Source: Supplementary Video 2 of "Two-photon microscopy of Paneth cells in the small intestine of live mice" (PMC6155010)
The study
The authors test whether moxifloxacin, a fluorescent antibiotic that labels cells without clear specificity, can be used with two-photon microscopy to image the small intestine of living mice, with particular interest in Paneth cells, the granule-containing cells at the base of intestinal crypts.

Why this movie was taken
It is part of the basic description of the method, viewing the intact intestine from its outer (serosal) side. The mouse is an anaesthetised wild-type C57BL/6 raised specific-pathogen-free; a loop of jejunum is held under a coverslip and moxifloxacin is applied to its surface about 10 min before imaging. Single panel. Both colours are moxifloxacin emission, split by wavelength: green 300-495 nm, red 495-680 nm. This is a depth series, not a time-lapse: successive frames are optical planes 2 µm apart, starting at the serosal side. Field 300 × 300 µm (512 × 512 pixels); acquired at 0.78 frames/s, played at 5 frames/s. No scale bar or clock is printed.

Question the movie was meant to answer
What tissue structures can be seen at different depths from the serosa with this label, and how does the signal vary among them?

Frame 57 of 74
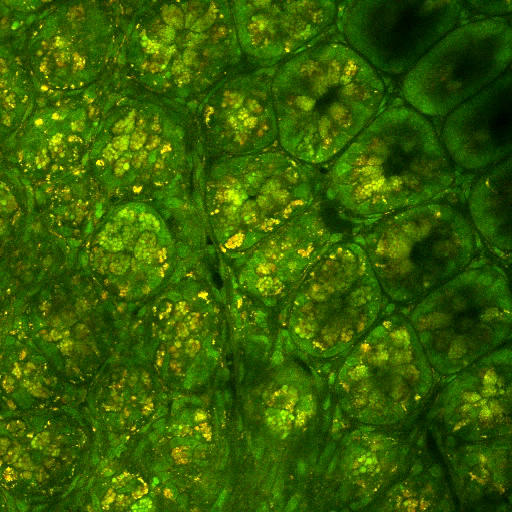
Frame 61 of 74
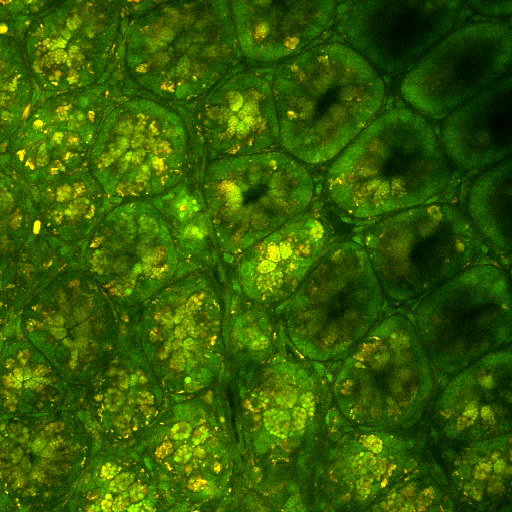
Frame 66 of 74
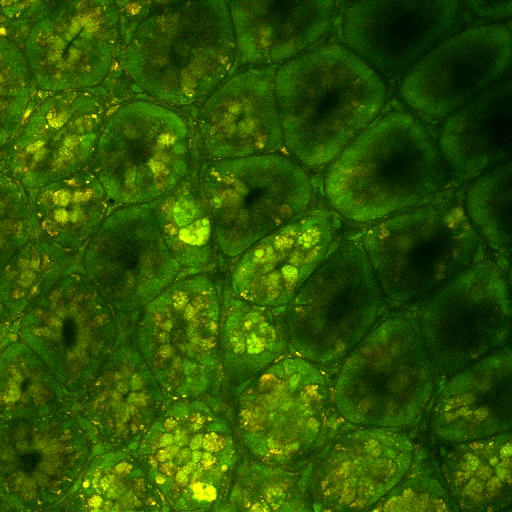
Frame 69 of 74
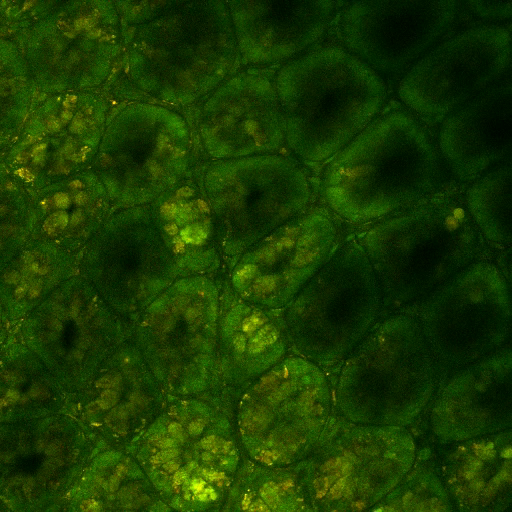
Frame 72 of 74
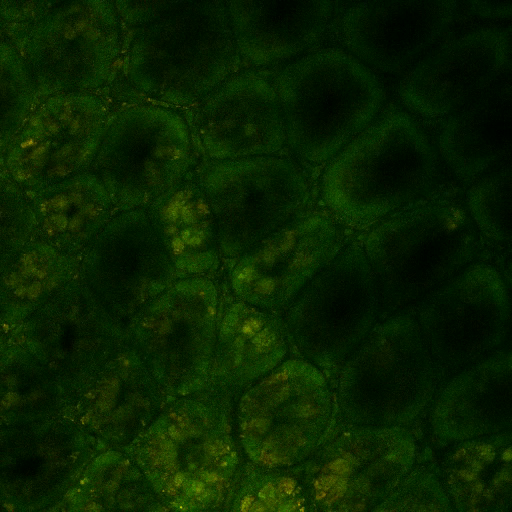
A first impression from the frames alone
A few crypt-base cells form a distinct bright, short-wavelength-rich granule class, possibly Paneth-goblet intermediate cells. Frames: in the oblong crypt, a diffuse bright cell at one pole (frame 61) resolves into coarse, bright granules with relatively more short-wavelength signal (frames 63-66). Neighbours in the same crypt keep finer granules with more long-wavelength signal. Two other nearby crypts hold similarly bright cells. Because both types share one crypt and plane, laser power and depth cannot explain the difference. Established: crypts also contain goblet cells and, in some conditions, intermediate cells with mixed Paneth and mucous granules. Inference: the class may reflect cell type, granule maturity, pH or matrix chemistry. Similar spectral differences appear in larger crypts from frame 49.

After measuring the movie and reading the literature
Bright crypt-base cells vary; no separate class shown
At the bottom of mouse intestinal crypts five granule-filled cells do glow brighter than those around them, but only one of the five is strongly greener at some depths, and without a stain for cell type it cannot be told whether any of them is more than a goblet cell or a normal variant of a Paneth cell.

The tests that would settle this, lysozyme and MUC2 on the same cells and a granule pH measurement, cannot be run on the movie. Identity and mechanism are therefore untested.

The first reader proposed a distinct class of crypt-base cells with bright, coarse, short-wavelength-rich granules. Five such bright cells are there in this field, each over several planes. Colour is another matter: strongly green in 1 of 5, mildly in 2, not judgeable at peak in 2 because green saturates.

For the pole cell the tests disagree. At frame 63 its R/G equals that of same-crypt neighbour U (0.75 at nearly equal green), and its percentile at matched brightness overlaps its neighbours'. Yet a local brightness fit puts it slightly greener than E and F in 7 of 7 planes and U in 6 of 7, though not D (3 of 7). D has fine granules, so coarse and green do not go together in that crypt. The pole cell's granules do look larger in frames 62-65, from few blobs near the detector floor.

The best within-crypt contrast is small-crypt cell G, greener than neighbour H at matched brightness in 7 of 7 planes, modestly. The upper pair cell B is the greenest in places: R/G 0.54-0.57, hardly saturated, 3rd-4th percentile in frames 63-66. But the track at its position averages -1.6 SD over frames 57-68 and ranks 12th of 208, so it is not a lone outlier. Its partner A is saturated in most planes; in the one clean plane it resembles B.

Colour across 208 tracks has one hump with weak gain from a second component (BIC 566.6 to 562.8); pooled blobs prefer two and carry a green-side tail, but repeat cells across planes. A class is not shown, and a rare one is not excluded.

The paper attributes granule colour to acidity and does not compare granule cells within a crypt. Fig. 1c, this movie, marks only Paneth granules; Fig. 3a shows smooth green-yellow cells without comment. The same group reports goblet-cell labelling elsewhere, so a goblet cell is a plain reading for B, though B is granular. Intermediate cells are known but rarer in wild type; the same paper calls wild-type granules uniform, which counts against ordinary variation.

None of the 5 movies opened can test colour. What is left as new is small: modest colour differences between granule cells in one field of one mouse.

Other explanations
(a) Paneth-goblet intermediate cells. For: they exist in mouse crypts; B is granular yet green. Against: reported as fewer in wild type than in IL-10-null ileum; no evidence of dual content. B 15%, C 8%. (b) Immature or less acidic Paneth granules. For: the paper reports a blue shift between pH 5 and 7. Against: LysoTracker and moxifloxacin nearly co-extensive in SPF granules; untested here. B 30%, C 25%. (c) Another cell state, such as a dying or recently loaded cell. For: B and A lie beside a vessel. Against: packed granules. B 15%, C 7%. (d) Display artefact: green clips in A and K, and a red offset (R 3.2 when G 20.2 in f74) makes R/G depend on brightness; it contributes, but B is unsaturated and green after matching. (e) Depth or overlying tissue: R/G falls from f63 to f68 in most cells, but same-plane contrasts (G over H) remain. (d) and (e) are contributing causes, not given separate shares.

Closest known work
Nearest, PMC6155010 (source, opened): same dye and tissue, granule-versus-cytoplasm colour put down to pH; no cell-to-cell comparison in a crypt. PMC6820527 (passages opened): same group, moxifloxacin labels conjunctival goblet cells and, in preliminary results, mouse colon goblet cells; not small intestine, no Paneth comparison. PMC6738610 (passages opened): AB+/PAS+ intermediate cells counted in mouse ileum, more in IL-10-null than wild type, granules uniform in wild type; fixed tissue. Left as new: only the modest colour differences between granule cells in this one field (B in some planes, G over H). Others in search listings were not opened.

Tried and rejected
Raw R/G as a class marker: red offset makes it track brightness (correlation with R 0.59-0.80). Background-subtracted dR/dG: values up to 3.1; its preference for two components (726.4 to 599.7) favours a class but is dominated by that tail, so not relied on. Blob size: floor 1.7 µm. Coarse/fine energy against colour: correlation -0.05 to -0.26, a weak trend in the reader's direction (coarser, greener). Mixture test: no positive control, so its near-null result is weak. Videos 1, 6, 7, 8 and 10 were not opened.

